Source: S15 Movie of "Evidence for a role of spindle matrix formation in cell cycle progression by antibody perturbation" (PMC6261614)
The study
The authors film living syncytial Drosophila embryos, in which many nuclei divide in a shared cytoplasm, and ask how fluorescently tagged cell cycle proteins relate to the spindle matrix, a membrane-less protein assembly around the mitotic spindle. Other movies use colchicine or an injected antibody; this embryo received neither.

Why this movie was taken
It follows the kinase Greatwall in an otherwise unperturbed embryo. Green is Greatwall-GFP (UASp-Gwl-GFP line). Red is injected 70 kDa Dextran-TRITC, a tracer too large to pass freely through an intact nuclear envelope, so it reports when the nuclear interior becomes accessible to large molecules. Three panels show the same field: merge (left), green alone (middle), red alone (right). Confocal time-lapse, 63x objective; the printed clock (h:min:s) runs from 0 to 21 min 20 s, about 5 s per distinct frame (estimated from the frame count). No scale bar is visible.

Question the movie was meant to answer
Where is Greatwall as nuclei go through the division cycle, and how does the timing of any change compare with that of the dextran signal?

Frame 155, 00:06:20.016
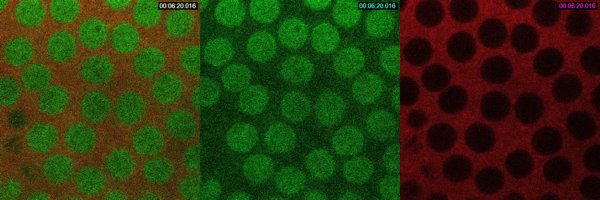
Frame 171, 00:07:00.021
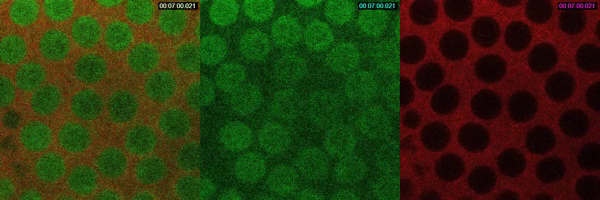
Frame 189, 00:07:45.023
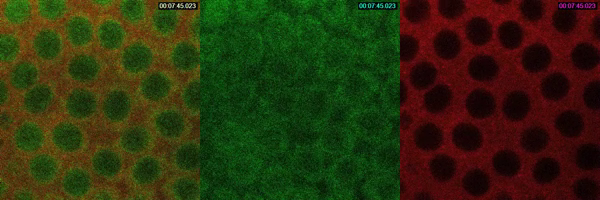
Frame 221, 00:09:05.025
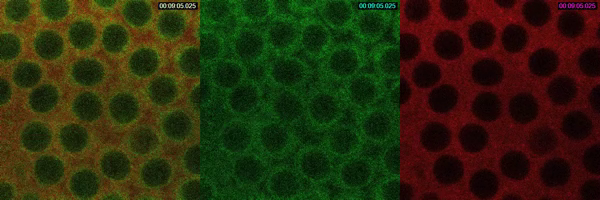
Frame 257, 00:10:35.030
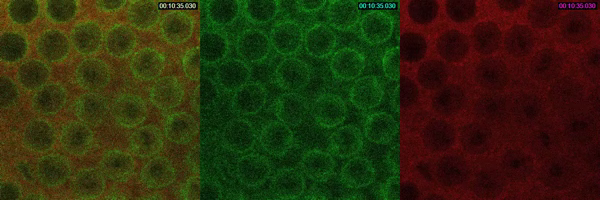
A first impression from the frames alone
Greatwall falls below the cytoplasmic level while nuclei still exclude 70 kDa dextran. Seen: central nuclei lose most of their excess Greatwall by 7:00. By 8:30 to 9:05 nuclei are darker than cytoplasm in Greatwall-GFP, while dextran-free areas stay dark and sharp. Known: Greatwall leaves the nucleus before envelope breakdown in cultured fly and human cells. Inference: equalisation through leaky pores would stop near equality, so overshoot favours active export with reduced import, or strong cytoplasmic binding. The overshoot and the lead of about three minutes constrain mechanism more than early exit alone.

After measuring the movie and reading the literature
Greatwall leaves nuclei before their envelope opens
In one living fly embryo, the mitotic kinase Greatwall dropped below its cytoplasmic level in all 21 nuclei measured before a large tracer could enter, which fits the already published view that it is actively exported; the source paper itself shows and plots the loss.

Greatwall is a kinase that helps start mitosis by restraining a phosphatase. In this unperturbed syncytial embryo it is about twice as bright in interphase nuclei as in cytoplasm. The first reader saw it fall below the cytoplasmic level while nuclei still excluded 70 kDa dextran. That is real. Its mechanism was not tested: no export inhibitor, mutant, smaller dextran or inert protein of similar size is available in these movies.

I tracked 21 nuclei. The median nucleus-to-cytoplasm ratio fell from 1.86 at 6:00 to 0.65 at 9:00 while the dextran ratio stayed at 0.23-0.26. Every nucleus (21 of 21) was below one by 8:30, and all crossed one before dextran entered. In 20 the margin was 2.10 +/- 0.14 min; half-time to half-time it was 3.30 +/- 0.14 min. One nucleus leaked dextran early, with a margin of only 0.24 min. By 7:00 only 12 of 21 had lost most of their excess, chiefly central and lower-right ones.

Does this point to active export? Probably. After dextran enters, core Greatwall rises in 21 of 21 nuclei, so the deficit seems partly to depend on the barrier. But recovery is incomplete: 15 of 21 cores are still below one at 11:12, the innermost zone averages 0.86, and outer zones may be inflated by rim signal. Cytoplasmic capture therefore stays a live contributor. Cyclin B and Ran remain nuclear until breakdown in their movies, so nuclei are not emptying generally, though neither is an inert control. In-plane signal falls about 28% and later recovers; I infer dilution out of plane rather than destruction.

The source paper says Greatwall is exported before envelope breakdown, shows the dark nuclei at 9:15, and plots the fall with dextran flat and the later joint rise. Its summary diagram draws an empty prophase nucleus. Reviews I opened already describe Cdk1-driven, CRM1-dependent relocation and Polo-dependent 14-3-3 retention in Drosophila, and NLS phosphorylation. The primary papers could not be read.

What is left is small: an explicit ratio below one, and similar lags in 20 nuclei of one embryo, which a shared mitotic wave would also give. The leaky nucleus does fill with dextran while keeping its outline and still loses Greatwall on time, but it is one nucleus and its leak began after exit had started. The finding is sound, in the source paper, with a published mechanism, so I score it low.

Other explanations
1) Passive export or leak plus cytoplasmic capture (14-3-3, ER) as main cause: about 12%. For: green rim and network; Polo/14-3-3 retention is known; 15 of 21 cores stay below 1 after breakdown. Against: 21 of 21 rise once dextran enters, so a fixed sink alone is not enough. Soluble complexes that cannot re-enter remain possible and belong to the published model.
2) Passive equalisation through leaking pores: about 3%. For: a leak too small for 70 kDa dextran is not excluded. Against: 21 of 21 overshoot below 1; Cyclin B and Ran do not equalise before breakdown; nucleus 21, leaky to dextran, still falls below 1.
3) Destruction in the nucleus: about 3%. For: whole-field green falls about 28% and cytoplasm gains little. Against: field returns to 63-68 by 11-13 min and 90 by 21 min; dilution out of plane suffices. Focus change and new synthesis are not controlled.
4) Focus, bleaching or display artefact: under 2%. Dextran edges stay sharp in 20 of 21 nuclei, the fall is timed nucleus by nucleus, and signal returns.

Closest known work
Nearest opened: PMC6261614 (source): same movie, event and conclusion of export before NEB. Left as new: only the explicit N/C below 1 (21 of 21) and the per-nucleus lag. PMC6941129 (review, opened): Drosophila Greatwall relocalised via CRM1 after Cdk1 phosphorylation (Wang 2016), Polo gives 14-3-3 binding and cytosolic retention (Wang 2013), mammalian Mastl exported CRM1-dependently before NEB (Alvarez-Fernandez 2013); same mechanism, no embryo dextran timing in the passages read. PMC9465306 (review, opened): Greatwall becomes cytoplasmic in prophase, NLS phosphorylation by Cdk1 or Plk1. Primary papers PMC3718974, PMC3808628 and PMC8042607 were requested but are not in the open collection, so not read; Wang 2016 seen only as a citation. They may already hold a ratio below 1. PMC3154958 (opened): passages returned gave no Greatwall timing.

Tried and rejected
Repeated frames removed, saturation checked. Dark offsets of 0-30 grey levels: mean deficit remains at all. Fixed cytoplasmic sink as sole cause: disfavoured, not excluded (rise in 21 of 21, but equality in only 6 of 21). General emptying of nuclei: not seen with Cyclin B or Ran. The same kind of ratio finds a visible exclusion: tubulin-mCherry in S9, 0.40-0.44 then entering. Order of Greatwall return versus dextran entry dropped: the Greatwall minimum precedes 10% dextran entry in 20 of 21, by about 0.4 min, but a minimum and a 10% threshold are not like for like, and nucleus 21 shows the reverse (-1.47 min). No export rate fitted: volume and offset unknown.

